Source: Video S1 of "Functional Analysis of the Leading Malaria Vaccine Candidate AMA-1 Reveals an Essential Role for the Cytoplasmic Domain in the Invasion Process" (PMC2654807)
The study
The authors work with Plasmodium falciparum, which multiplies inside human red blood cells as a schizont that produces merozoites, the invasive form. They study AMA-1, a transmembrane protein needed for red cell invasion, using tagged versions, an inhibitory peptide and live video microscopy.

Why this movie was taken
It is part of the basic description of the tagged protein in living parasites, filmed around the time of schizont rupture and merozoite release. The parasites are 3D7 strain carrying an extra, episomal copy of full-length AMA-1 fused to GFP, under the AMA-1 promoter; whether this copy is the 3D7 or W2mef version is not stated for this movie. No inhibitor is mentioned. Single panel, greyscale fluorescence: bright signal is AMA-1-GFP. No other marker is shown. The stated rate is 1 frame per second; the clock at upper left runs from 0 to 303 s, and many frames in the file are repeats. No scale bar is given.

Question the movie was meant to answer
Where is AMA-1-GFP in the parasites, and does its distribution or the parasites' behaviour change over the recording?

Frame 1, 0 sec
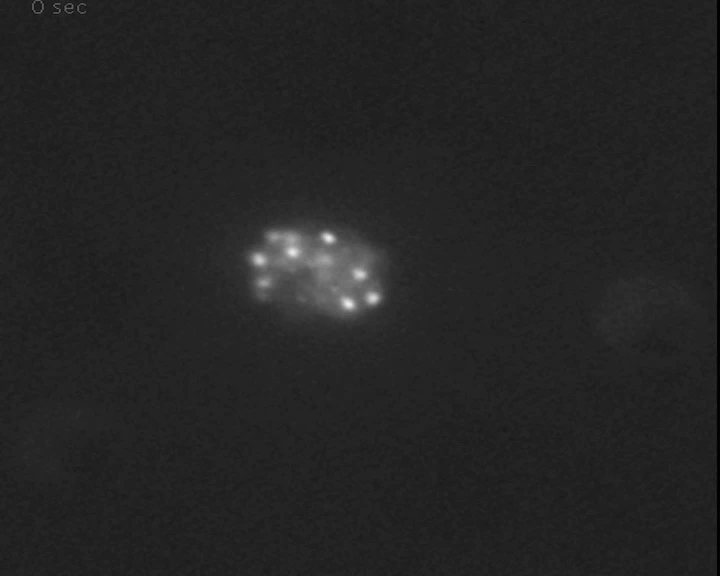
A late *P. falciparum* schizont is packed with daughter merozoites, each apparently holding most of its AMA-1-GFP in a single compact store. Seven or so sharp spots and several blurrier ones lie within one tight cluster, probably one per merozoite, with others out of focus. From other work, AMA-1 is made late in schizogony and kept in micronemes, secretory organelles at the merozoite's apical end. Around egress it is released onto the merozoite surface, where it helps form the tight junction with a new red cell, and its ectodomain is later shed by a protease. The spots fit apical microneme stores, although no second marker identifies that pole.

The movie asks whether AMA-1 stays in these stores or spreads around the merozoites as the schizont ruptures, which should turn dots into rims. For now the merozoites remain grouped, so they have probably not been released, but neither the red cell membrane nor the vacuole membrane is labelled to prove it. The weaker haze between spots could be out-of-focus stores, protein still in the secretory pathway, or some AMA-1 already on surfaces. A darker patch within the cluster may be the residual body with its haemozoin. The very faint disc nearby is probably another red cell.

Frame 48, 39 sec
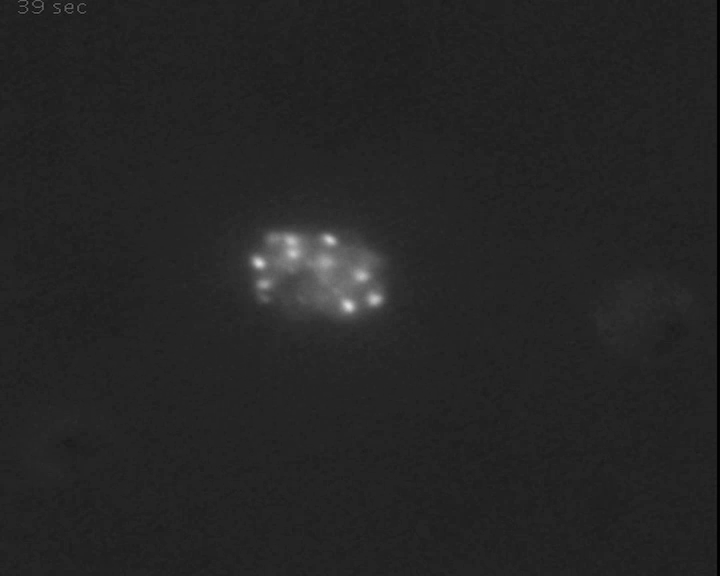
The schizont holds steady for these 39 seconds, with AMA-1-GFP still in compact stores and no sign of egress. Each bright store can be followed in nearly the same place relative to its neighbours, so the merozoites are still packed together and held in place, probably by the intact vacuole and red cell membranes. Free merozoites would be expected to scatter or jostle. No store spreads into a rim, which argues against bulk release of AMA-1 onto merozoite surfaces in this interval, although a small surface pool could be lost in the haze.

Near one end of the cluster, one blurred store sharpens while the one beside it weakens. A slight tilt or focus shift explains this more simply than protein moving between merozoites. The darker patch within the cluster also persists, as expected for a residual body with haemozoin, though that identity remains a guess.

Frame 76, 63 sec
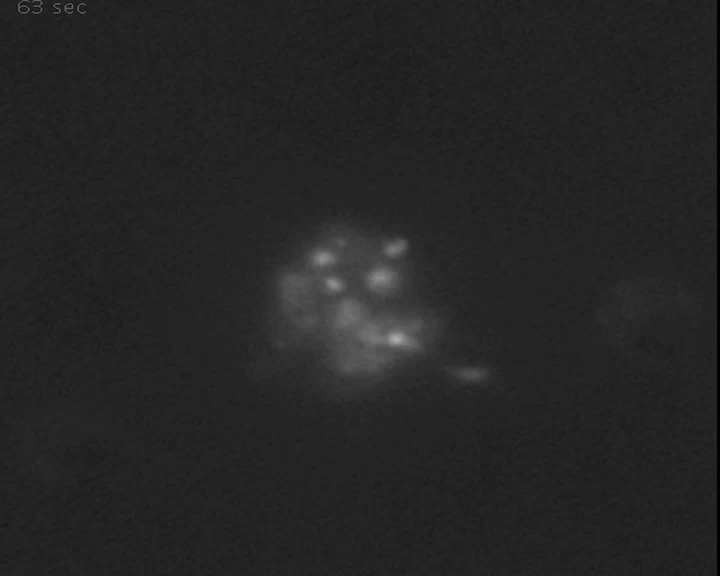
The schizont ruptures in this interval, between 57 and 63 s, after a short period of internal rearrangement. Until 48 s the merozoites stay locked in place. By 51 s and on to 57 s their AMA-1-GFP stores change position relative to one another and the cluster bends into an arch around the dark patch, more than focus drift alone would give. In other work, the vacuole membrane breaks before the red cell membrane (PMC11731718), so the merozoites may be loosening inside a still-intact host cell, though neither membrane is visible here.

Then confinement is lost within 6 s. The cluster has only begun to bulge at 60 s; by 63 s the merozoites spread over a wider area and one store lies clear of the group, drawn out into a streak, probably by movement during the exposure. Such speed fits release of stored pressure and membrane tension rather than merozoite motility.

Several merozoites still carry compact stores, so egress does not require wholesale dispersal of AMA-1. The hazier ones could be out of focus, moving, or starting to put AMA-1 on their surface; this frame cannot separate these.

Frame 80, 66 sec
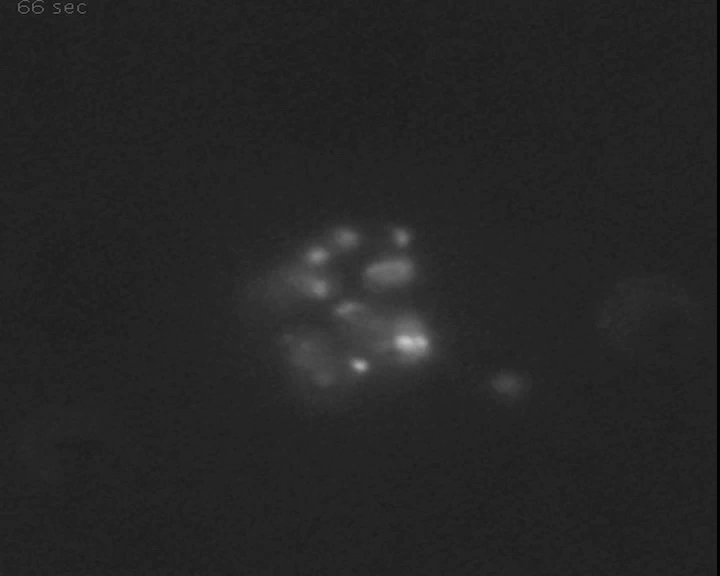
The released merozoites keep separating: over these 3 s the group, without its outlier, widens about as much as in the 3 s before, though most merozoites stay in a loose cluster. Gaps open between neighbours, and part of the blurred mass gives way to distinct AMA-1-GFP stores as merozoites shift and turn through the focal plane. The lone merozoite has moved about a body length farther out, but is now a dim, round blur rather than a streak, so it is probably slower and out of focus. At this scale fluid drag stops a cell almost as soon as the push ends. Continued spreading therefore suggests that something still pushes or carries the cells, perhaps the last recoil of the host membrane or the flow it set up. What holds the others together is unseen; residual membrane or contact with the residual body are guesses.

Most in-focus merozoites still show compact stores, so rupture has not emptied AMA-1 wholesale. One merozoite now has an elongated, fairly even signal about the size of a whole cell. This could be early surface spread, but movement or two overlapping stores would look the same.

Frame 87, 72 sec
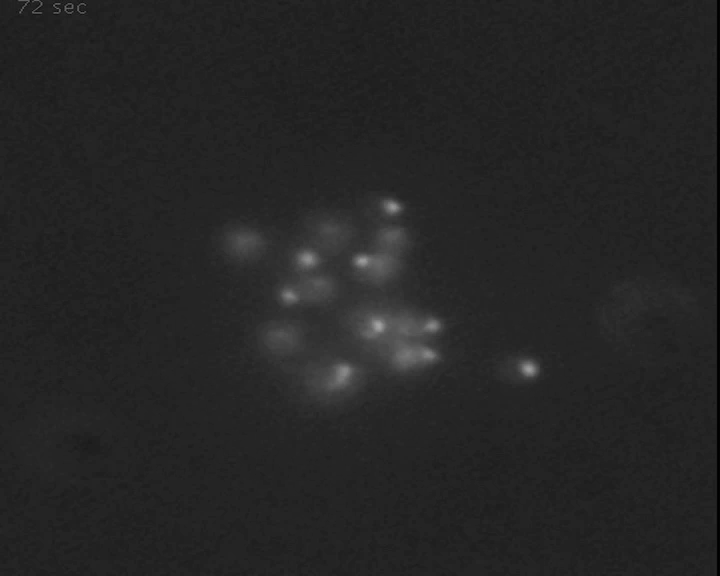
The burst is now running down: the released merozoites still spread over these 6 s, but by less in each 3 s than at rupture, and AMA-1-GFP remains concentrated in compact stores about 10 s after release. Individual merozoites shift and turn by roughly a cell length or less, and those at the edge of the group move outward, as expected from residual flow and Brownian tumbling; nothing here requires motility. Most still stay together, so whatever holds them has not fully let go.

The elongated signal I suggested might be early surface spread separates into two spots by 69 s, so overlapping stores now explain it better.

The lone merozoite is the cleanest test because it has no neighbour to confuse it. It drifts only slightly, shows a two-lobed signal at 69 s, then one sharp spot with a faint haze to one side. That fits a polar microneme store viewed from changing angles; the haze could be a little AMA-1 elsewhere in the cell, or blur. No merozoite shows a clear rim, so any surface pool is still small or undetectable here.

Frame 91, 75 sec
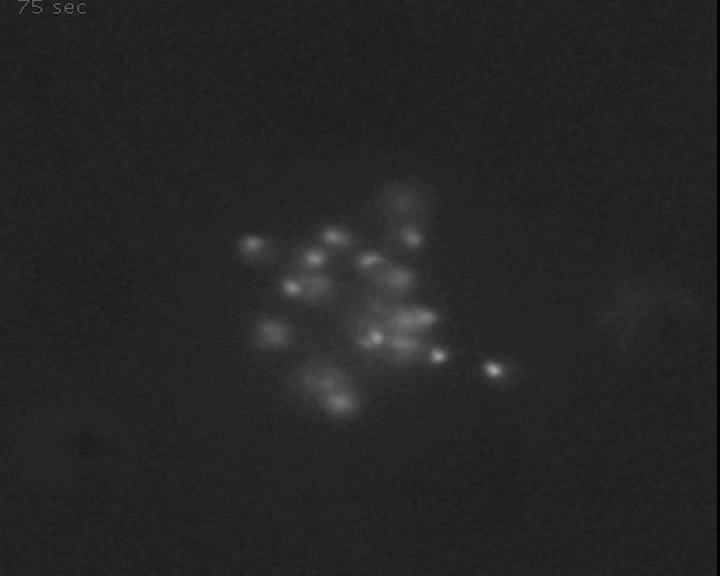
The merozoites now mostly tumble within the loose group, and AMA-1-GFP stays polar rather than spreading around them. Three blurred merozoites along the upper side of the group resolve into compact stores, while the sharp store at the top apparently fades into a blur. This weakens the idea that the hazier cells had already released their AMA-1: these, at least, were probably out of focus or facing another way.

The lone merozoite seems to have turned around. Its bright store swings from the side facing away from its siblings to the side facing them, while the faint haze, possibly the cell body, barely moves. The store's apparent return toward the group is therefore probably rotation plus a short drift; Brownian motion and local flow could produce both, without any attraction or gliding.

The group has almost stopped expanding. No merozoite shows a convincing rim, although surface AMA-1 too weak to stand out beside the stores remains possible.

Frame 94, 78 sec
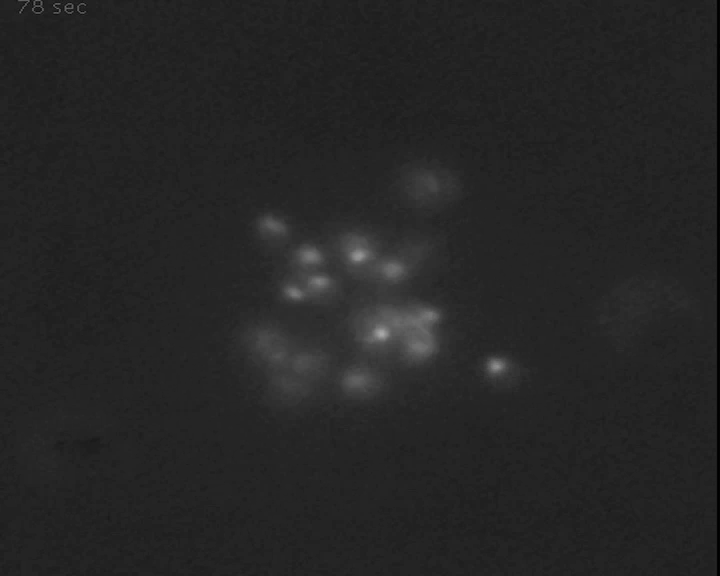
The released merozoites have stopped spreading as a group and now jostle individually, with AMA-1-GFP still polar about 15 to 20 s after rupture. Their movements have no common direction: the outermost merozoite on one side shifts slightly inward, the blurred one at the top drifts outward, and one below apparently moves back toward the clump. Free cells about 1.5 µm across should diffuse roughly a body length and turn substantially in 3 s, so thermal motion is enough.

One merozoite that was only haze beside a sharp store now shows its own compact store, again favouring focus or orientation over AMA-1 release. The reverse happens below, where several stores fade into broad blurs, probably as cells leave the focal plane.

Several merozoites remain in a tight clump, so some attachment or unseen residual material may hold them. A curved signal at its edge could suggest a rim, but overlapping merozoites explain it equally well. The lone merozoite hardly moves and keeps one store with a faint halo.

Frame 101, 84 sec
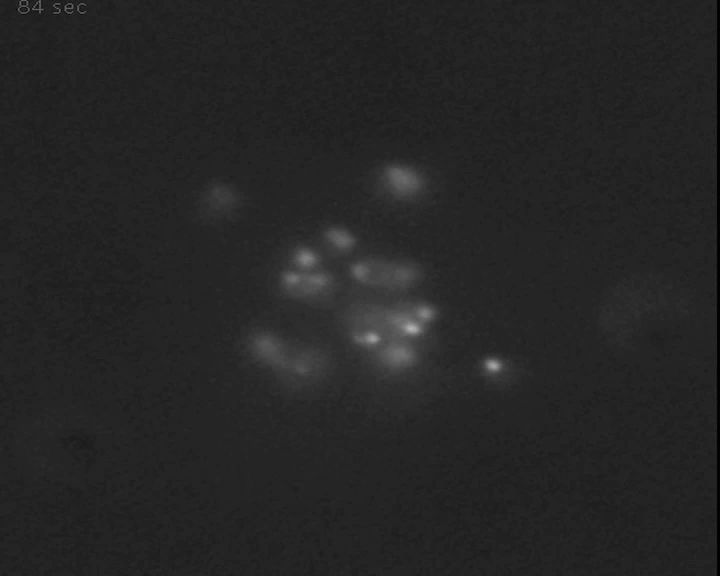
The merozoites are now coming free one by one from the edge of the loose group, while AMA-1-GFP remains mostly in polar stores 21 to 27 s after rupture. One at the upper left apparently drifts outward and blurs. Another below moves away, dims by 81 s and is gone by 84 s, probably having left the focal plane, since bleaching or secretion would not remove one cell's signal alone.

The curved signal that hinted at a rim breaks into separate spots by 81 s, so overlapping merozoites explain it better. The new elongated signal above the clump likewise follows two neighbouring spots drawing side by side. Haze beside some stores, as in the pair on the left, could be weak surface AMA-1 or out-of-focus neighbours.

The lone merozoite barely moves over 6 s, less than expected for a freely diffusing cell. It may be resting on or stuck to the glass, and its AMA-1 is still one compact store.

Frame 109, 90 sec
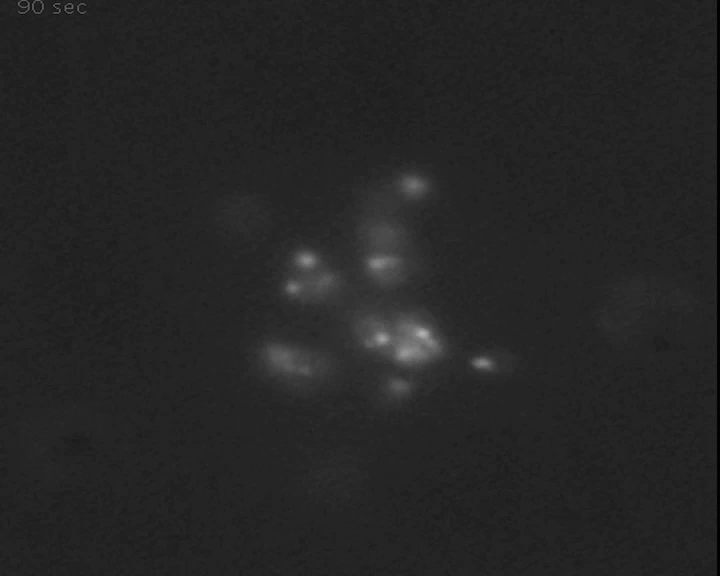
The loose group keeps shedding and reshuffling merozoites 27 to 33 s after rupture, with AMA-1-GFP still mainly in compact stores. The merozoite above the left-hand trio apparently moves about one body length toward the top of the group by 87 s, then can no longer be told from the haze there. Such a step fits diffusion plus local flow, while its siblings in the trio barely shift, so the latter may be held together. The upper-left outlier drifts and nearly fades, probably leaving focus. A store now lies just below the clump, so one merozoite has probably come free or risen into focus.

The lone merozoite holds still until 87 s, then its store swings toward the group while the haze trails on the far side. This weakens my suggestion that it was stuck; it may be loosely tethered or simply settled.

Above the clump, the store signal forms a short bar along one edge of a cell-sized haze. It could be an apical cap of AMA-1 beginning to spread, but two neighbouring spots seen at 87 s make overlap likelier. The curved signal in the clump is equally ambiguous.

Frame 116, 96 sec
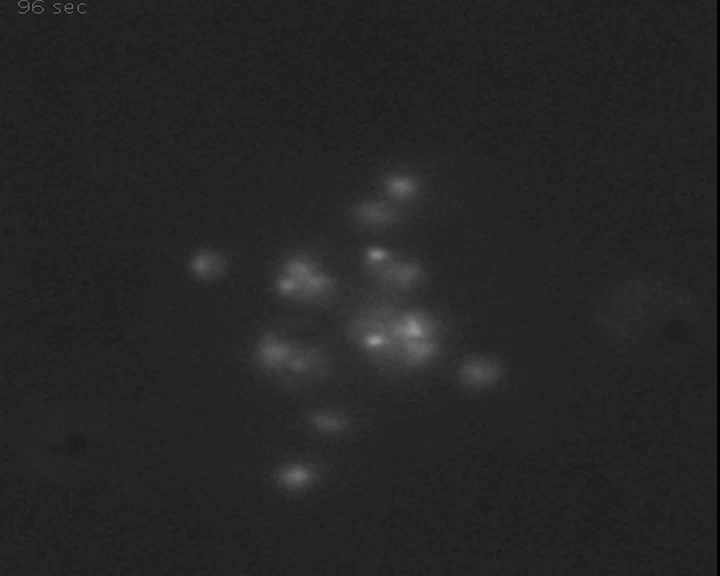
Merozoites at the edge of the loose group keep drifting away, but AMA-1-GFP remains mainly in compact stores 33 to 39 s after rupture. The upper-left outlier, almost lost at 90 s, brightens again as it drifts, and a merozoite well below the group emerges from faint haze with a clear store by 93 s. Recovery this fast fits cells re-entering focus, not AMA-1 loss and replacement. The merozoite just beneath the clump is gone from that spot by 96 s, and a dim one has appeared farther out, probably the same cell coming free.

Above the clump, the bar resolves by 93 s into one sharp store beside a hazy neighbour, so overlap explains it better than a spreading cap. The clump's curved signal also separates into spots.

The lone merozoite hardly moves, yet its store softens into a round, cell-sized blur. Surface spread could look like this, but the left-hand trio blurs too while the outliers brighten, so a small focus shift is likelier.

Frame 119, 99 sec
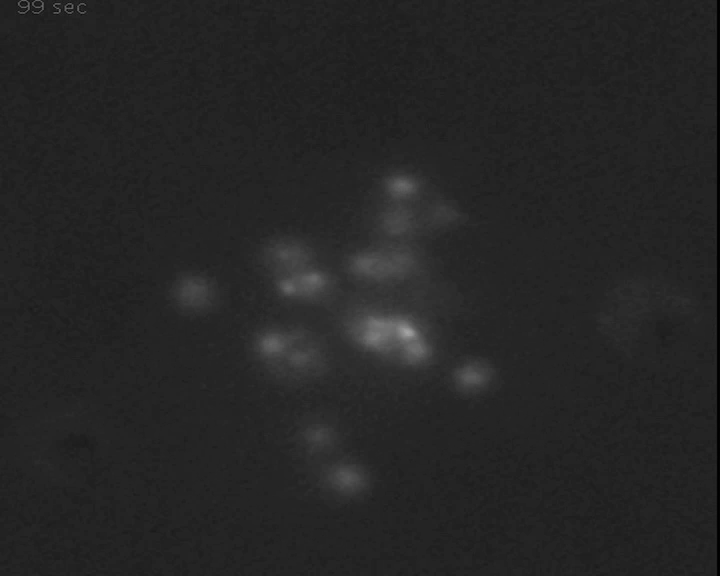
The merozoites keep separating, and a group that seemed held together now loosens. In the upper left-hand trio, one merozoite shifts away from two AMA-1-GFP spots that sharpen side by side, so any tether is weak or was only crowding. The clump also rearranges: its lower store blurs or moves among its neighbours, leaving a short arc of stores that fits overlapping cells better than one merozoite's rim.

Far below the group, the brighter merozoite apparently moves more than a body length sideways in 3 s while the dimmer one shifts little. Diffusion plus local flow could do this, though the two cells could also have changed places and brightness.

The lone merozoite remains a cell-sized blur, hardly tighter than at 96 s, although its total signal has not fallen. Defocus or AMA-1 spread over the cell would both leave that pattern, so it no longer serves as a test. The upper-left outlier drifts and softens too, as a cell moving in depth would. AMA-1 still shows no clear redistribution 36 to 42 s after rupture.

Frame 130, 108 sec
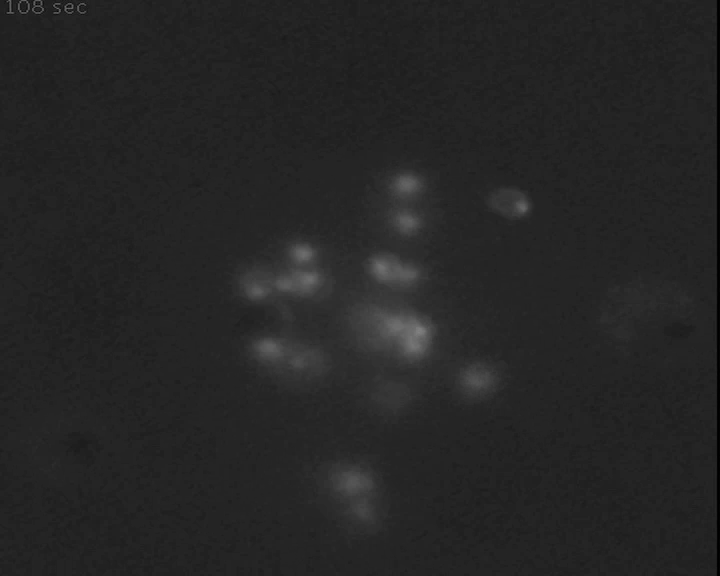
One freed merozoite now gives the first convincing sign that AMA-1-GFP is no longer only in its apical store. It leaves the top of the group as a dim streak at 102 s, drifts outward as a blurred oval, and by 108 s comes into focus as a thin rim around a darker interior, with a bright spot at one end. That fits AMA-1 spread over the surface while some remains in, or has just left, the micronemes. The cell has no neighbour to create a false ring, though defocus could exaggerate one. The spread may predate this frame, since the cell was blurred before. Haze I put down to focus in other merozoites could therefore hide weak surface AMA-1.

Most siblings still show compact stores 45 to 51 s after rupture, so translocation is probably not synchronous, or their rims are lost in blur. The upper-left outlier wanders back and settles beside the trio, as expected from diffusion and flow rather than steady outward motility.

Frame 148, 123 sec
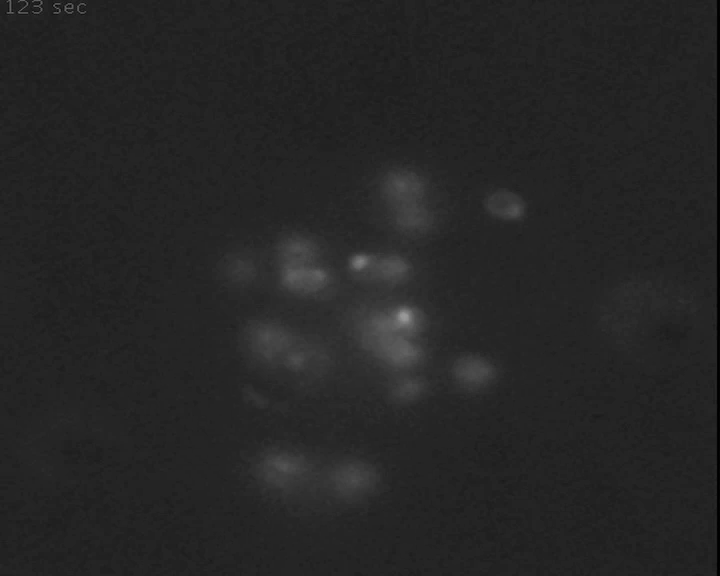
The merozoite with surface AMA-1-GFP keeps its oval outline for another 15 s, which makes a passing focus artefact unlikely. Its bright end dims by 111 s and is weakest at 120 s, but stands out again at one edge by 123 s, while the rest of the cell stays equally bright throughout. A small turn or focus change explains that better than AMA-1 moving from the apical store over the surface. The cell therefore seems to hold both pools, steadily.

A second merozoite, only a faint haze below the clump at 108 s, comes into focus at 111 s as a small partial rim with a bright cap. It then tumbles to a compact signal and drifts back toward the clump, so it is weaker evidence of the same two pools.

Two siblings in and above the clump show sharp stores at 123 s, about a minute after rupture. With others blurred, this suggests that surface AMA-1 differs between merozoites. The upper-left outlier wanders out, back and out again, fading as it probably leaves focus: tumbling rather than directed motility. A dark patch glimpsed among the left-hand merozoites at 108 to 111 s could be the residual body with its haemozoin.

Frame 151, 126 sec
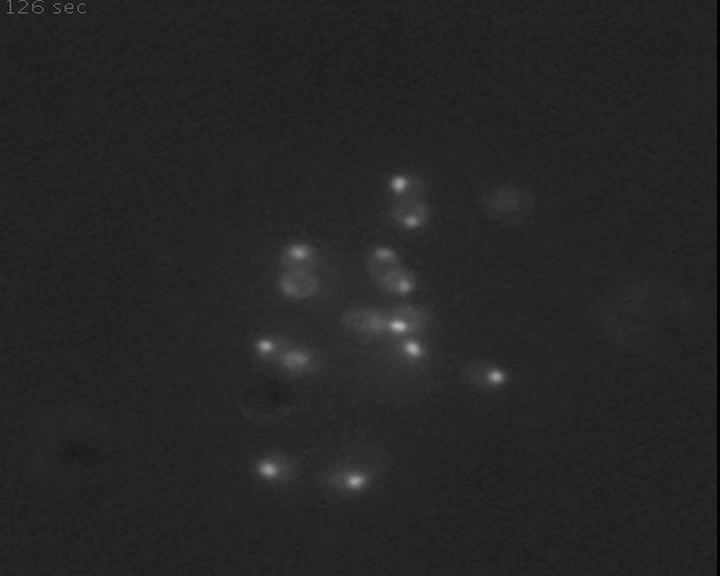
Most merozoites still hold AMA-1-GFP in a compact apical store 63 to 69 s after rupture, but a minority now show it around the cell as well. Nearly all the siblings sharpen together while the first rimmed merozoite fades to a blur, so the focal plane has shifted; protein did not gather back into stores. The lone merozoite proves the point: its cell-sized blur becomes one sharp store with no change in total signal.

Where two spots lay side by side below the upper left-hand merozoite, one round outline of similar width now appears, with a darker interior and only a weak marginal spot. The two spots were probably opposite edges of this one cell, though a second merozoite could have left focus. It is the best second candidate for surface AMA-1. The lower cell of the top pair and the pair above the clump show faint outlines plus a bright spot, as expected if release is partial. Others keep a strong store with only weak haze. This mixture supports uneven surface AMA-1, though a store turned out of focus could mimic a late stage.

The new focus also shows a dark body with a faint bright edge beneath the lower left-hand pair, probably the residual body with haemozoin left behind by the merozoites. The companion brightfield movie shows a similar pigmented round body after rupture.

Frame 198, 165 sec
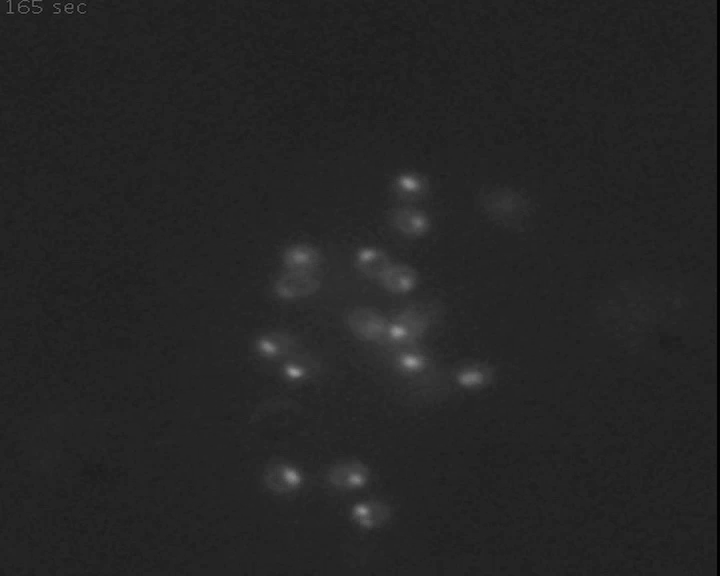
More merozoites show AMA-1-GFP around the cell as well as at the apical store, but turning reveals it better than any steady discharge does. The two far below the group show a faint rounded body whenever the store swings to one edge, the left-hand one as early as 135 and 147 s, while its store is still strong. By about 100 to 110 s after rupture their stores have dimmed only slightly more than the rest of the cell, so bleaching accounts for most of the softening and any spread is slight. The lower cell of the upper left-hand pair keeps its outline, but a small bright spot appears at different places on its edge from 141 s, so its store was probably partly turned out of view. The lowest clump merozoite changes from a sharp store to a broad crescent at 153 s and back to a sharp store by 156 s. Reversal within 3 s means a turn or movement, not AMA-1 spreading.

Most merozoites now barely travel, probably because they have settled on the glass, yet their stores still swing as the cells rock. A third merozoite emerges from haze beside the far-below pair and shows first a bar, later two spots, so its store may be elongated or divided. Another below the clump slips in and out of focus from 144 s and is lost by 165 s.

The dark body tumbles beneath the lower left-hand pair, its bright edge facing different ways. It is about one and a half merozoite lengths across, as a residual body with haemozoin might be.

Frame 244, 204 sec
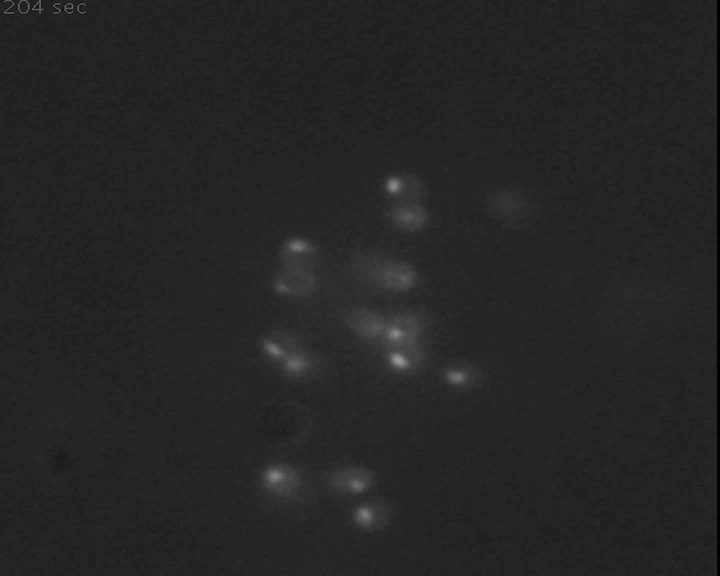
AMA-1-GFP is split between apical stores and cell outlines in much the same way as before, 140 to 147 s after rupture, so any translocation is absent or too gradual to detect over 39 s. The lower cell of the upper left-hand pair keeps its outline and small marginal spot throughout, supporting a real surface pool. Its partner's store softens, then returns as a sharp cap, so that cell probably turned rather than emptied.

The left-hand cell far below the group swings its store across its body, yet the store stays strong compared with the rest of the cell, so it is not visibly emptying. The third cell's two spots become one, making orientation likelier than a divided store.

The merozoite beside the clump blurs by 177 s and recovers a compact store by 204 s, probably after moving in depth. Another, with a partial rim, appears far below at 195 s and is gone by 204 s. Most others barely travel, so these excursions suggest loosely held or free cells, with no clear gliding.

